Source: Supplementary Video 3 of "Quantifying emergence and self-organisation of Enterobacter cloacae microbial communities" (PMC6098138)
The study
The authors film communities of a motile bacterial isolate, most closely related to Enterobacter cloacae by 16S rRNA sequencing, in semi-solid medium, and develop a mathematical analysis of how cells are arranged in space across the plate over time.

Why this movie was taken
It is one of four replicate time-lapses (labelled Experiment 3) under the same conditions. About 10^6 cells (10 µL) were placed at the centre of a 94 mm Petri dish with 10 mL of motility gel (0.26% agar, M9 salts, glucose, succinate and four amino acids; about 1.3 mm thick), sealed with parafilm and kept at 25 °C. Single panel showing the whole dish. No fluorescent marker: an LED panel lights the plate from above and a camera images it from below, so regions with more cells block more light and look darker. The paper states one image every 10 min; the printed clock runs from 0.00 to 91.17 h. No scale bar; the dish nearly fills the frame.

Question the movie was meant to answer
How does the distribution of bacteria across the plate change over time, if at all?

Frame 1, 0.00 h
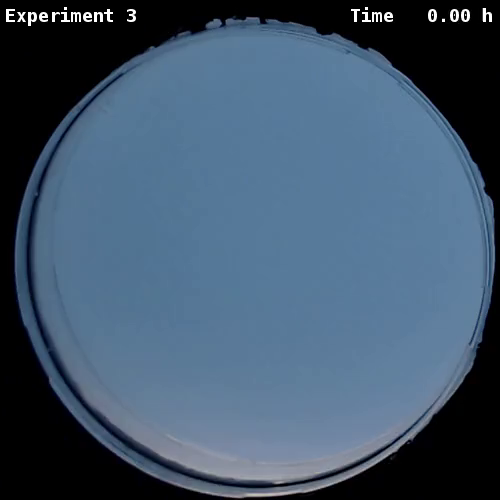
The system is a founding population of about a million Enterobacter-like cells, set at the centre of a thin, nutrient-laden gel. At 0.26% agar the pores are wide enough for flagellated cells to swim through the gel, not just over it. In related enteric bacteria such as E. coli, cells alternate runs and tumbles, sense amino acids through membrane chemoreceptors and bias their runs up the gradient. Because they also eat the attractant, a growing population carves its own gradient and can travel outward as a dense band; some species also release attractants of their own and gather into spots. Glucose, succinate and four amino acids could be used in sequence, and oxygen may become limiting in the sealed dish. The experiment asks what growth, swimming and signalling together do to cell density across the plate over days.

At 0 h the community is too sparse to detect: the gel transmits light almost evenly, with no darker patch even at the inoculation site. The cells are there, but not yet numerous enough to block light, and nutrients are presumably still uniform. The dark arc along the wall is the dish edge, already present before growth, so it should not be counted as bacteria later.

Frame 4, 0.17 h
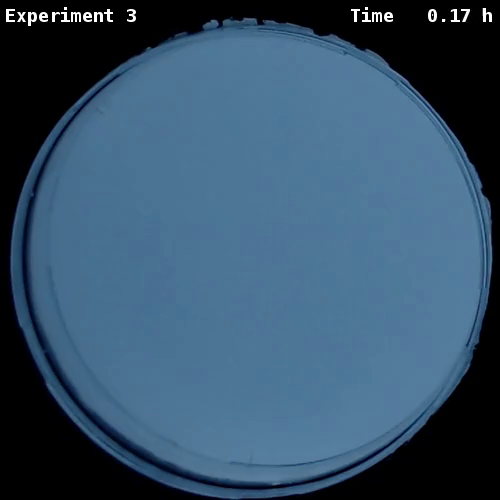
The community has not visibly changed in these ten minutes: the gel still transmits light evenly, with no darker patch at the central inoculation site. That fits the biology. Enteric bacteria on minimal nutrients at 25 °C typically need an hour or more to divide, and cells just moved into new medium often pause in a lag phase while they adjust their enzymes and transporters. The founders are therefore probably still close to their starting number. Any that are swimming would, at rates typical of soft agar, have wandered only about a millimetre or less, because the gel mesh keeps trapping and redirecting them.

The whole dish looks slightly dimmer and the pale glow by the wall has gone, but a change this fast, and reaching far from the inoculum, must come from lighting rather than from cells. Growth should instead appear first as local darkening at the centre.

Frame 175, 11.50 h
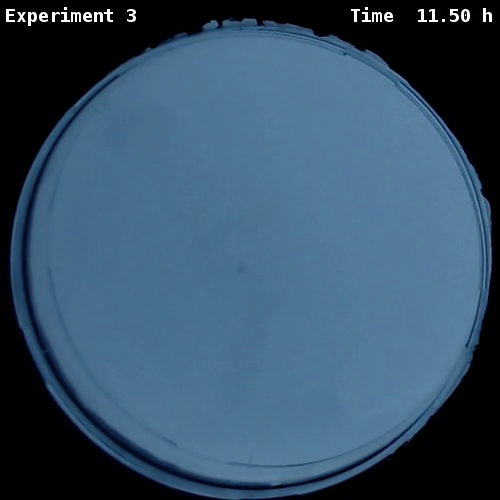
The founders have multiplied enough to be seen: a small dark spot, roughly 2 mm across, now marks the inoculation site. It was undetectable through the first several hours, emerged faintly at about 8 h, and has darkened steadily since. That supports the earlier expectation of local darkening at the centre. A lag followed by several doublings would explain it, since exponential growth stays invisible until the cells scatter enough light through this thin gel.

The visible population remains compact, with no dense ring around it; only a faint, diffuse haze lies beside the spot, which might be dilute swimmers or cells displaced at inoculation. Probably local consumption is only beginning to carve a gradient steep enough to organise a migrating band.

Irregular shading has also spread between the centre and the wall and in patches along the wall. Part of it was there before the spot could be seen, and the replicate plates carry similar sharp-edged patches in different places, so condensation probably explains much of it. Without a front linking it to the spot, I would not count it as bacteria yet.

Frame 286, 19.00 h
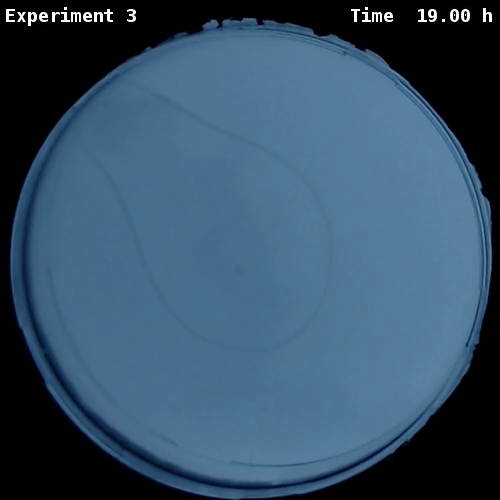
The community has switched from growing in place to travelling. A faint ring formed around the inoculum at about 14-14.5 h, sharpened into a thin dense band by 15.2 h and then advanced roughly 3 mm/h on its free sides, reaching 16-18 mm from the inoculation spot. The spot stays small and loses over half its contrast between 12 and 16 h, so many of its cells probably left with the band. That speed and sharpness fit chemotaxis better than undirected swimming: cells probably deplete an attractant, perhaps one of the amino acids, and climb the gradient they make. Related E. cloacae isolates in a similar gel form bands 12-18 h after inoculation that move at 2-5 mm/h (PMC6448878).

The front is teardrop-shaped because a second population joined it. One patch near the wall darkened, formed its own arched edge by about 16.5 h and joined the central band by about 17 h; the shared outline now reaches the wall. That patch was therefore probably cells, whereas the other near-wall shading launched no front. A second front appears near the wall on the same side in the replicate plates too, so something common to the setup, perhaps a tilt that let inoculum run, is likelier than a single accident. No dense line persists where the fronts met, as expected if both had depleted the gel between them and lost their gradient, although this movie does not measure nutrients.

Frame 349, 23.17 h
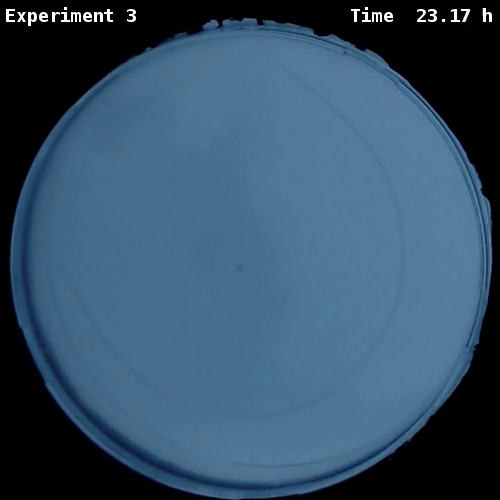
The community is sustaining its outward migration: the dense band moves at a nearly constant 3-3.5 mm/h and on its free sides now lies about 29-32 mm from the inoculation spot. Steady speed over four hours fits a self-made gradient, because the cells reach fresh attractant as fast as they deplete it behind them; undirected spreading from a fixed source would slow with distance. Growth probably helps replace cells that drop out of the band. Any cells left in its wake are too dilute to see: gel just crossed by the band transmits about as much light as before, and the darker area around the centre was already there before the band set out.

The merged front is also losing its teardrop shape. Its inward-curving flanks have straightened and then bowed outward, while its ends sweep along the wall away from the second population. Each stretch of band advancing locally at similar speed would smooth the outline this way, without coordination between distant cells.

Behind the front, the central spot remains small and no new spots or second ring have formed, so there is no visible sign yet of aggregation.

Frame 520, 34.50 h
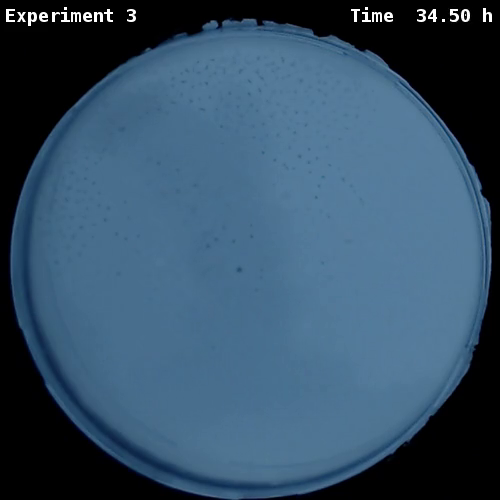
The community has gone from travelling to aggregating. The migrating band kept its pace to about 26 h, when its free side was roughly 41 mm out and within a few millimetres of the wall, and it was gone by 27 h. Cells then stayed spread through the gel without visible structure for only an hour or two. From about 28 h a few faint spots appeared near the inoculum and inside the second population; new ones multiplied after 31 h, and by 34.5 h there are about two hundred, roughly 2 mm apart in the crowded sectors flanking that second population. The far half of the dish is still almost bare.

Since most spots arise hours after the front passed, the band did not simply drop them in its wake. E. cloacae mixed evenly into soft agar also forms spots (PMC8759663), so a band is not required. Probably cells secrete an attractant, so small excesses recruit neighbours; E. coli on succinate does this with aspartate. Local growth of trapped clones is an alternative, though the rapid, fairly regular appearance favours recruitment. The lopsided onset suggests that local density, nutrient depletion or oxygen sets the timing; this movie cannot say which.

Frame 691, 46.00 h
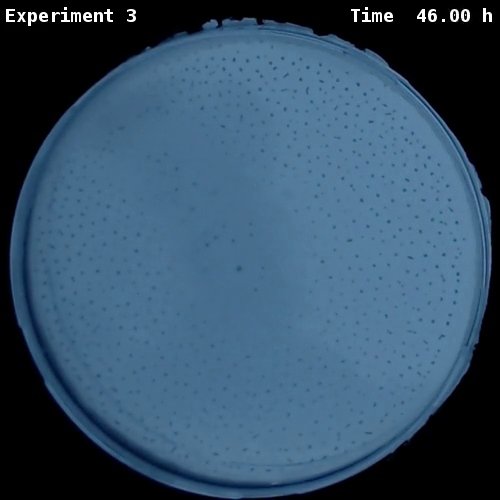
The community has extended aggregation to nearly the whole dish: spots spread around both flanks from the side of the second population, reached the far wall by about 42-44 h, and now number nearly 700. Their order only partly follows the migrating band. Aggregates appeared about 12 h after it passed in the densest early sector but about 18 h after it on the far side, and places crossed at nearly the same hour began clustering some 7 h apart. Time since the band passed therefore cannot be the only clock. The band was a little denser in the early sector, which fits a local density threshold; attractant spreading from existing spots could also relay the onset.

Most established spots stay put, typically moving only 0.1-0.2 mm in six hours, while many darken, so recruitment or growth still outpaces dispersal. In the earliest crowded sector, clusters have become rounder and slightly fewer, with nearest neighbours moving from about 1.6 to 1.8 mm apart. Some close pairs appear to join into elongated spots; E. cloacae aggregates in related work migrate further and often merge (PMC8759663). Other elongated spots began as short streaks that tightened. Further out, spacing is fairly even at about 2 mm, as expected if each aggregate drains cells from its surroundings.

The centre and second-population area remain sparse, although cells reached them first; early local nutrient exhaustion may limit clustering there.

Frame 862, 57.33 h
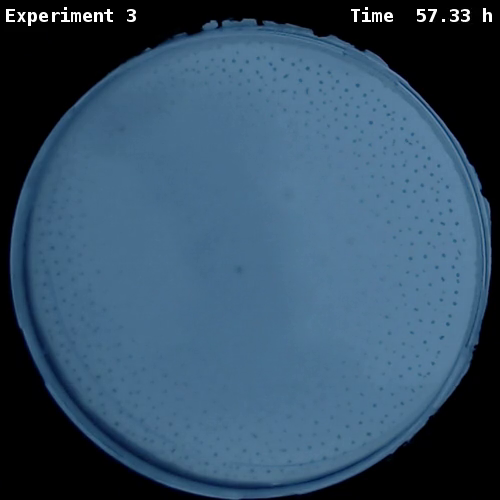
The aggregates are now dispersing, so clustering is proving to be a transient phase. The spotted zone holds until about 50 h and then dissolves outward from the centre: on the darkest side its inner edge retreats from about 15 to 24-26 mm from the plate centre by 57 h, at roughly 2 mm/h after 52-54 h. Spots survive mainly in a band along the wall, interrupted beside the second population. Loss roughly follows distance from the centre and the order in which the band passed, but not the order in which aggregates formed: the sector that clustered earliest is among the last to clear.

The spots fade where they stand rather than travelling to the wall. One dark cluster inside the darkest sector stays compact until about 54 h, then softens and widens into a faint patch by 57.3 h; its peak darkness falls by about three quarters while the shading summed over it falls only about a quarter. That favours cells swimming out over lysis, which need not widen a spot. Probably the cells exhaust the substrate needed to make attractant, or the attractant builds up until its gradients flatten; oxygen limitation is another possibility. Nearer the wall, most clusters hold position, and several elongated ones become rounder, so local cohesion persists there for now.

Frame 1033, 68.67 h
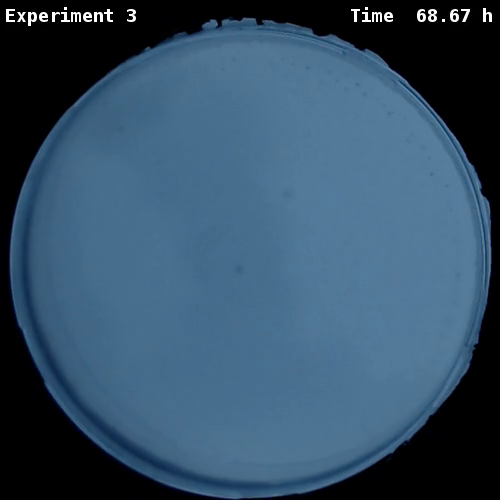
The community is completing its dispersal: hundreds of aggregates have dwindled to a few faint ones near the wall, mostly in the darkest sector. Dissolution moves outward at much the same pace as before, roughly 2 mm/h, carrying the inner edge of the spotted zone there to about 36 mm from the plate centre by 63-65 h. Fainter clusters elsewhere along the wall are nearly gone by 63 h, so the densest aggregates last longest, perhaps because they hold more cells and a stronger signal.

Spots still fade in place, and no second travelling band appears, yet many also spread as they fade: isolated aggregates are typically about a fifth wider once they have lost around two thirds of their darkness. That supports cells leaving over simple loss on the spot, though it is indirect. Probably attractant production fails almost everywhere as a shared substrate or oxygen runs low, letting cells spread evenly. An even gel need not be empty, but it cannot show whether cells are swimming, starved or lysed.

One broad faint patch persists, but it appeared before the spots around it and darkened while they faded, so it is not a dissolved aggregate; slow local growth or condensation could explain it. The inoculation spot and a compact spot inside the second population outlast most aggregates, so they are probably held by trapped or poorly motile cells.

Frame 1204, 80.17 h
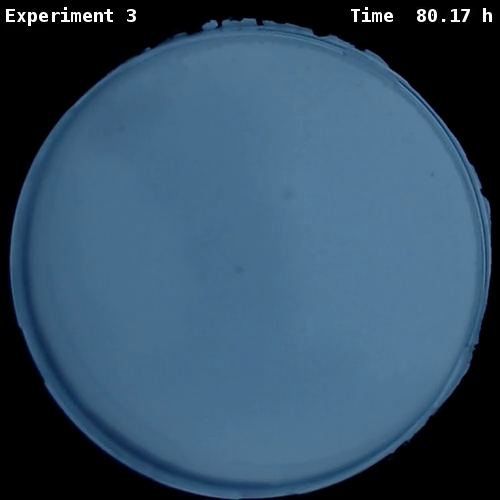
The community has settled into a nearly uniform, quiet state. Most of the last faint aggregates near the wall keep fading where they stand and become indistinct during this interval, but one small cluster in the formerly darkest sector keeps its contrast throughout and by 80 h is the clearest survivor, with only traces of others. No new spots or travelling band appear, so aggregation has not restarted; probably the cells have used up whatever carbon source or oxygen sustained growth and attractant production.

The inoculation spot and the compact spot inside the second population barely change over these 11 hours. Freely swimming cells should have blurred millimetre-sized features in that time, so these remnants are probably trapped, non-motile or dead cells, or material they left behind, and the surviving cluster may be going the same way. The broad faint patch is equally steady, but its origin remains uncertain. The even gel cannot show whether the rest of the cells are motile, dormant or dead.

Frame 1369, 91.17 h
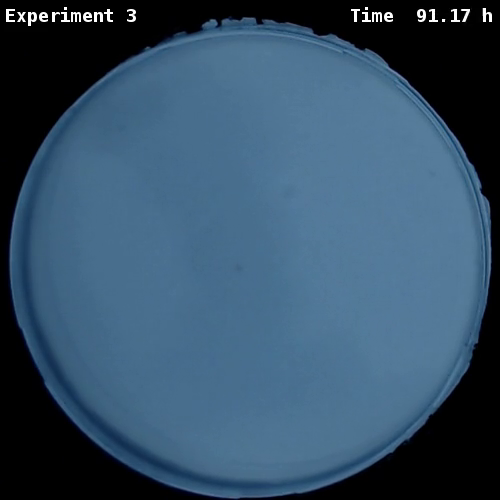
The community stays in its dispersed, quiet state to the end of the recording. The last clear aggregate, near the wall in the formerly darkest sector, loses about half its contrast where it stands and is faint but still detectable at 91 h; the other wall aggregates have sunk into the background. With no new front or spots, nothing suggests that attractant production or directed migration has resumed; exhausted carbon or oxygen remains the likeliest cause, though neither was measured.

The inoculation spot and the compact spot in the second population persist but look slightly weaker, so these remnants may be slowly losing cells or material rather than being completely fixed. Slow loss could mean lysis, settling or occasional escape. The broad patch fades by about a third; since its origin is uncertain, I would not read that as cell loss.

Over 91 h, then, cell distribution passes from a local inoculum, through a travelling band and a spread population, to transient aggregates and back to near uniformity. The final even gel shows lost spatial order, not how many cells survive.

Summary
A motile community grows, reshapes its chemical surroundings and moves in response, so its spatial order changes as resources change. The founders were undetectable at 0 h and formed a small central spot that emerged at about 8 h and was clear by 11.5 h. A dense band formed around this spot at about 14-15 h, joined the front of a second population near the wall by about 17 h, and advanced at roughly 3 mm/h until it came within a few millimetres of the wall at about 26 h. That steady pace fits cells following an attractant gradient they make by consumption. After only an hour or two without visible structure, the first aggregates appeared from about 28 h, numbered about two hundred by 34.5 h and occupied nearly the whole dish by 46 h, probably through a secreted attractant. From about 50 h they faded and often widened in place, from the centre outward; few remained at 68.67 h and almost none at 91.17 h. Exhausted substrate or oxygen probably ended aggregation, but neither chemicals nor individual cells were measured.

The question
The distribution changes strongly, and the movie answers this clearly at the scale of visible patterns. Cells are undetectable at 0 h, form a merged travelling band at 19.00 h, gather into unevenly distributed aggregates that number about two hundred at 34.50 h and nearly 700 at 46 h, retain only a few near the wall at 68.67 h, and look nearly uniform at 91.17 h. Order therefore rises and then falls, rather than spreading steadily outward. The three replicates go through the same sequence. The answer is only partial for absolute density and cause: sparse cells are invisible, illumination is uneven and condensation probably darkens some areas, and the final gel could hold motile, dormant or dead cells. A second population near the wall makes the pattern asymmetric; the replicates show a similar one on the same side, so it probably comes from the setup.

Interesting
1. The two fronts merged without leaving a dense line. This could mean that both depleted the same attractant; I am fairly sure of the merging, less of the cause. Inoculating two differently labelled strains, with a non-metabolised attractant as a control, would test it.

2. Aggregates appeared about 12 h after the band passed beside the second population but about 18 h after it on the far side, even where the band had passed at nearly the same hour. Time since passage alone cannot set the onset; local density or signal relay could, and I am fairly sure of the difference but not the cause. Barriers placed in the gel after the band passes should block relay but spare a local threshold. Receptor mutants and attractant measurements would test recruitment.

3. Dissolution spread outward at roughly 2 mm/h while aggregates faded in place, and it did not follow the order in which they had formed. Isolated aggregates were typically about a fifth wider as they faded, which favours cells leaving over lysis. Local exhaustion could release them; I am confident of the pattern but only moderately sure that cells swam away. Local succinate or oxygen addition, cell tracking and live/dead staining would test this.

